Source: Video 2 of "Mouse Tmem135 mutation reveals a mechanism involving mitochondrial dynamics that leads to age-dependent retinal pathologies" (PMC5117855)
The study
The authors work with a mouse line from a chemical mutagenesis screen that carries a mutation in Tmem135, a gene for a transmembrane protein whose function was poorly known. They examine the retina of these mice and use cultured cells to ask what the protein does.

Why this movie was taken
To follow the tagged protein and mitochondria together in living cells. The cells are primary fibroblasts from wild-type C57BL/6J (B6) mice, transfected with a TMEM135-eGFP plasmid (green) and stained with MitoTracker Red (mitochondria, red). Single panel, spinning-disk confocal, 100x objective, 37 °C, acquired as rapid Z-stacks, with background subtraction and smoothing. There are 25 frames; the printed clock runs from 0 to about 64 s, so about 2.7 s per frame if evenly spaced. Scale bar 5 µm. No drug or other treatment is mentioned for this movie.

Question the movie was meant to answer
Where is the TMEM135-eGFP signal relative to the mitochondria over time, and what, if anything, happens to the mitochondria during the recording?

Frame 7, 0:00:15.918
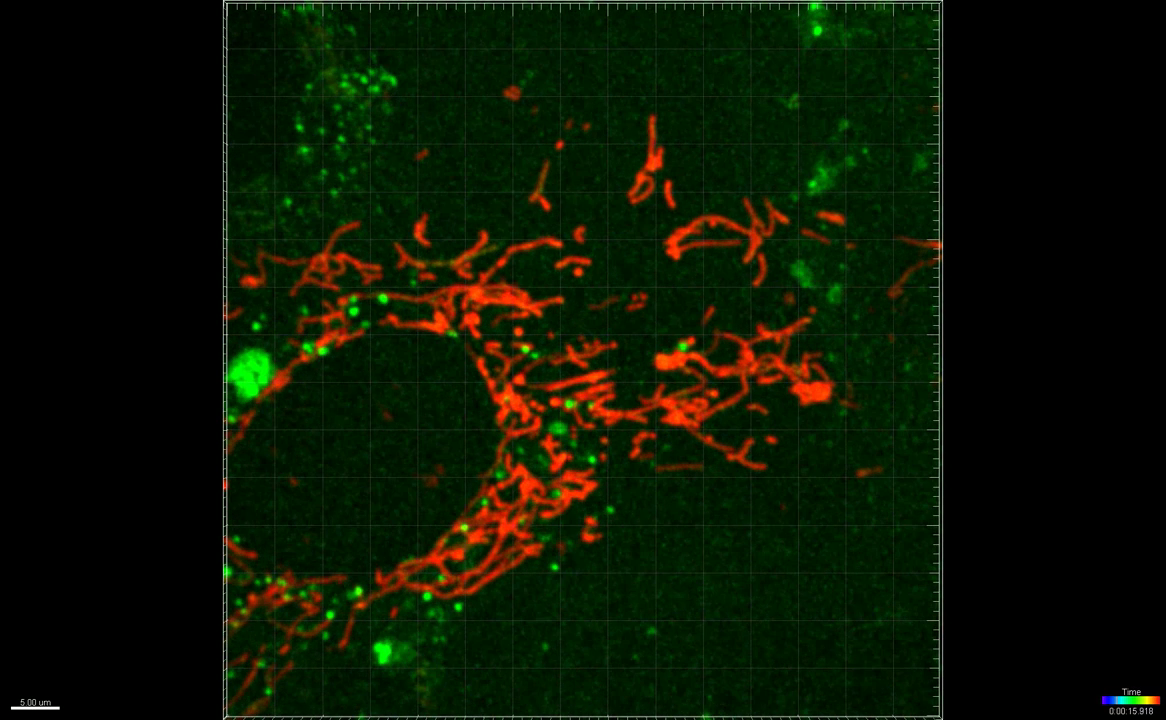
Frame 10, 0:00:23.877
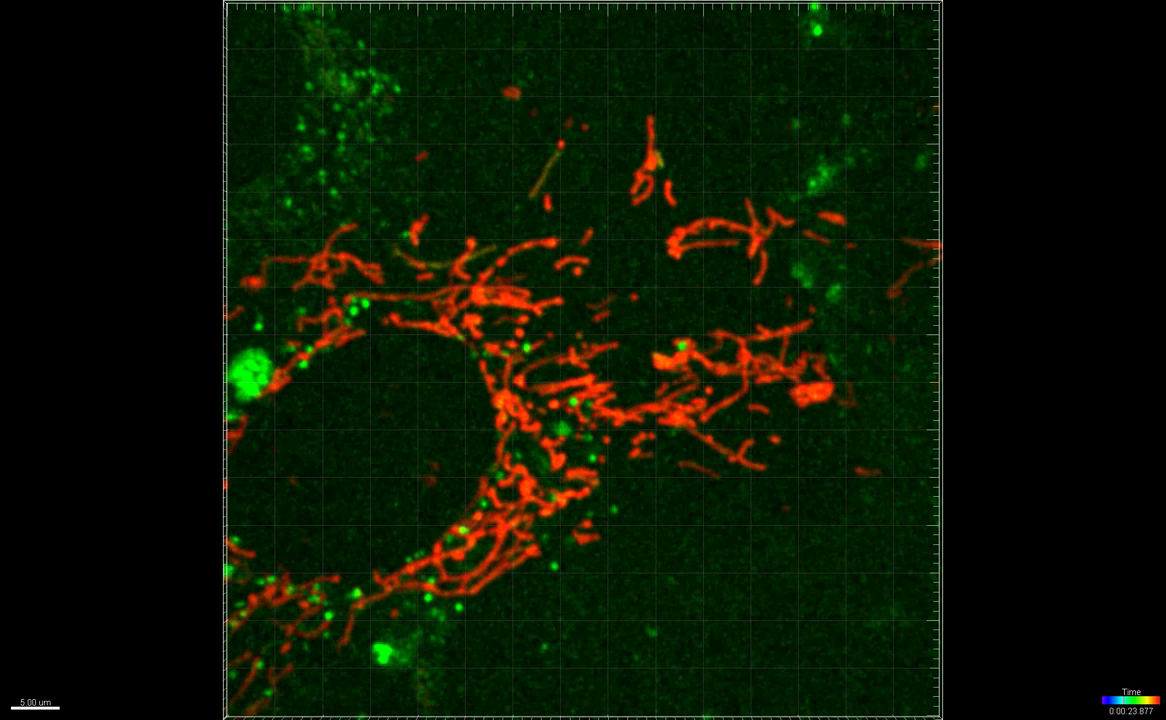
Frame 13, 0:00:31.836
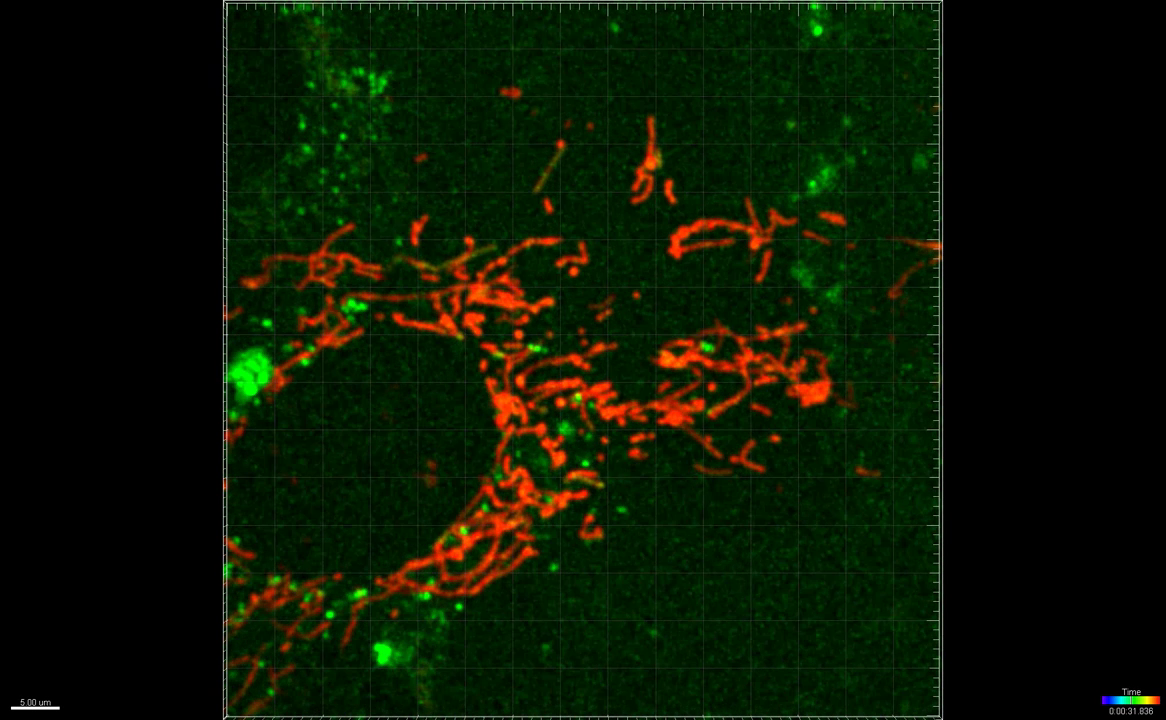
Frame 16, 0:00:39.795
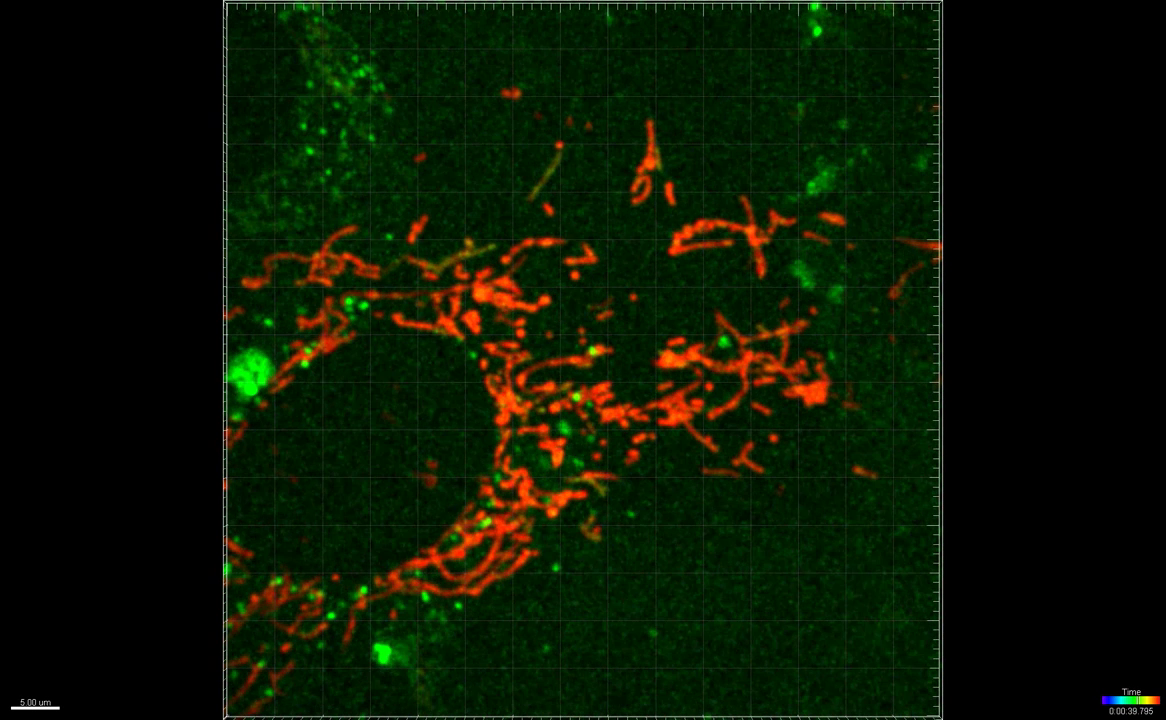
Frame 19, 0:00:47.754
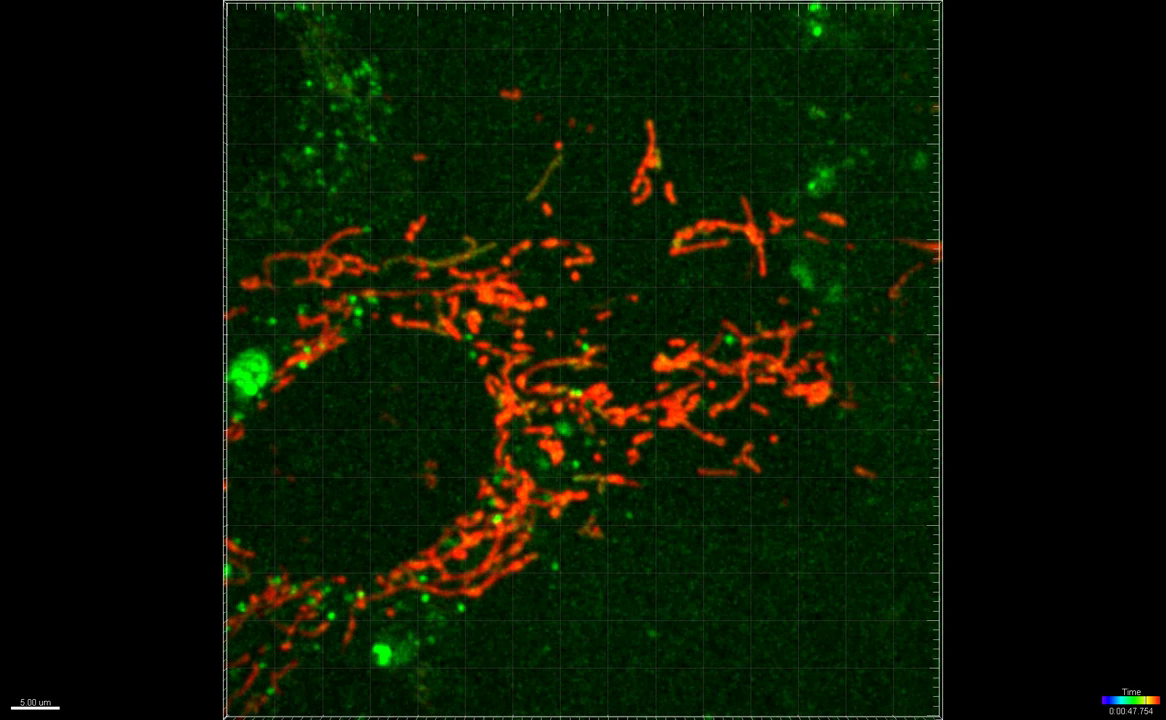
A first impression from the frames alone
Mitochondria switch one by one to weak MitoTracker with raised green-channel signal, mostly without recovery. Frames: individual mitochondria lose a clear part of their MitoTracker signal within one or two frames (about 3-5 s) and gain green-channel signal along their whole length, while touching or nearby mitochondria stay strongly stained. The switched ones mostly stay switched, and more switch after about frame 20. Established: uniform bleaching would dim all mitochondria gradually, and transient potential flickers normally recover. Inference: each mitochondrion probably crosses a threshold on its own, such as permeability-transition-like depolarisation under light stress. The green gain could be oxidised flavin, TMEM135-eGFP relieved of quenching or energy transfer to the dye, or a redistribution of the protein. The paired, opposite change in the two channels is not explained by the background.

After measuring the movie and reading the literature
A few mitochondria dim red, turn green
In one living fibroblast, a minority of mitochondria abruptly lost part of their red dye signal while gaining green signal, and most of the few that could be followed afterwards did not recover both signals; imaging damage is the likely but untested cause.

The tests that would settle the cause cannot be run here: no potential dye, dye-free or untransfected cell, light series or raw stacks. The fair independent test of the observation came out mixed.

A switch from red to dim red plus green does occur in some mitochondria. In a thin outer tubule the red peak falls from 148 to 83 between frames 6 and 8 and settles near 75, while green rises from 14 to about 40; the width is unchanged, so it has not left focus. The piece touching it stays red and flips later by itself. The hub of the arched mitochondrion follows at frames 22-25, while its leg and the tubule below do not. These two were followed by hand.

Across the cell the pairing is not the rule. Choosing events on red alone, 44 of 154 tracked points dimmed by more than 20%; green rose in 13, fell in 13 and was flat in 18. Thirteen exceeds the 6.8 expected by chance (p=0.009), and the largest drops pair more often (7 of 14), but many drops are probably overlap or tracking slips. Of 7 paired events with enough later frames, 1 recovered in both channels, although green alone came back in 3. "Mostly without recovery" thus rests on 6 of 7 events. Switched area grew from 0.7% at frame 7 to 6.6% at frame 25. A slow green rise in most mitochondria is partly display, since background noise grows 1.45-fold.

The cause is inferred. MitoTracker Red CMXRos under laser light is known to collapse potential, and photon stress opens the permeability pore, transiently then permanently. The network also shortens during this minute. Bound dye can survive depolarisation, so red loss is a weak measure of potential. Green could be energy-transfer relief, oxidised flavin, a dye photoproduct or TMEM135 itself; the movie does not choose.

The paper does not mention the change. It uses this movie for TMEM135 at division sites. Figures 4, 5 and 6 do not show it; Figure 6A reports population potential by flow cytometry, higher in TMEM135-overexpressing cells. Video 1 cannot test it.

What remains is a caution from one cell: some mitochondria in Video 2 look photodamaged while divisions are being judged. The kind of event is known; only the two-colour pairing is left, and a FRET paper cited in a check, which I could not open, may anticipate it.

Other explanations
1) Uniform bleaching, display scaling or background subtraction: explains part of the slow green rise (noise up 1.45-fold); cannot make one piece step while its neighbour does not. Under 5% for the two hand-followed mitochondria. 
2) Tracking slip, overlap or Z movement: probably explains many red drops without green gain (31 of 44) and may explain some of the 13 paired points, since chance gives 6.8. Not for the thin tubule, whose width is constant. 
3) Bleed-through of red into green: would fall with red; excluded for the steps, possible for the slow rise. 
4) Green photoproduct of CMXRos: fits the slow rise; predicts continued conversion rather than a plateau, unless bleaching is abrupt in damaged organelles. About 20%. 
5) TMEM135-eGFP recruited to failing mitochondria: does not by itself lower red; green fills the tubule fairly evenly, unlike puncta. 5-10%. 
6) Reversible flash: 1 of 7 testable events recovered in both channels, so some may be flashes. 10%. 
7) TMEM135 overexpression as cause or contributor: no control cell, untestable. About 10%.

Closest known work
Nearest opened: PMC9146742, transient then permanent depolarisation under photon stress, TMRM, model fitted to cardiomyocyte experiments. Same threshold idea; one channel, other dye and cell. 
PMC6009383 (opened, abstract only available): laser-lit CMXRos as photosensitiser causes potential loss even in unlit mitochondria. Same dye; no paired green gain described. 
Left as new after these: only the paired red-down, green-up step in some mitochondria of a CMXRos plus eGFP cell, with its cause unknown. 
PMC9460511 (opened): covalent dyes stay in depolarised mitochondria; its reference list names Elmore et al. 2004, on telling depolarised from polarised mitochondria by confocal FRET. Only that title was seen; from memory it would anticipate the paired change. 
PMC11083894 (opened): spinning-disk test of JC-1, CMXRos, TMRM; no paired switch in passages read. 
PMC3587568 (opened): single-mitochondrion TMRM fluctuations; no green channel. 
PMC10627182 (opened) and PMC13030966 (opened): no paired switch or GFP-MitoTracker energy transfer found. 
PMC10993500 (opened): no match for the search terms. 
Search abstracts only: PMC5331265 (pH flashes with potential drops), PMC8161535 (dye phototoxicity), PMC10541902 (TMEM135 and peroxisomes).

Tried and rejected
Paired opposite change as the general rule for dimming mitochondria: rejected, 13 of 44 red drops with green up, 13 down, 18 flat. Ratio-aligned medians (R 205 to 141, G 29 to 67): withdrawn as evidence, because points were selected on the ratio. Mask persistence 0.73-0.75 at lags 1, 3, 5: compatible with detection flicker or with real loss, so not used to claim permanence. Dye passed to neighbours: near 1.07, far 1.09, rejected as general. Two separate populations in the whole-cell histogram: not seen. Video 1 as control: unusable. Searches for CMXRos photoconversion and for GFP quenched by MitoTracker Red: nothing on point.

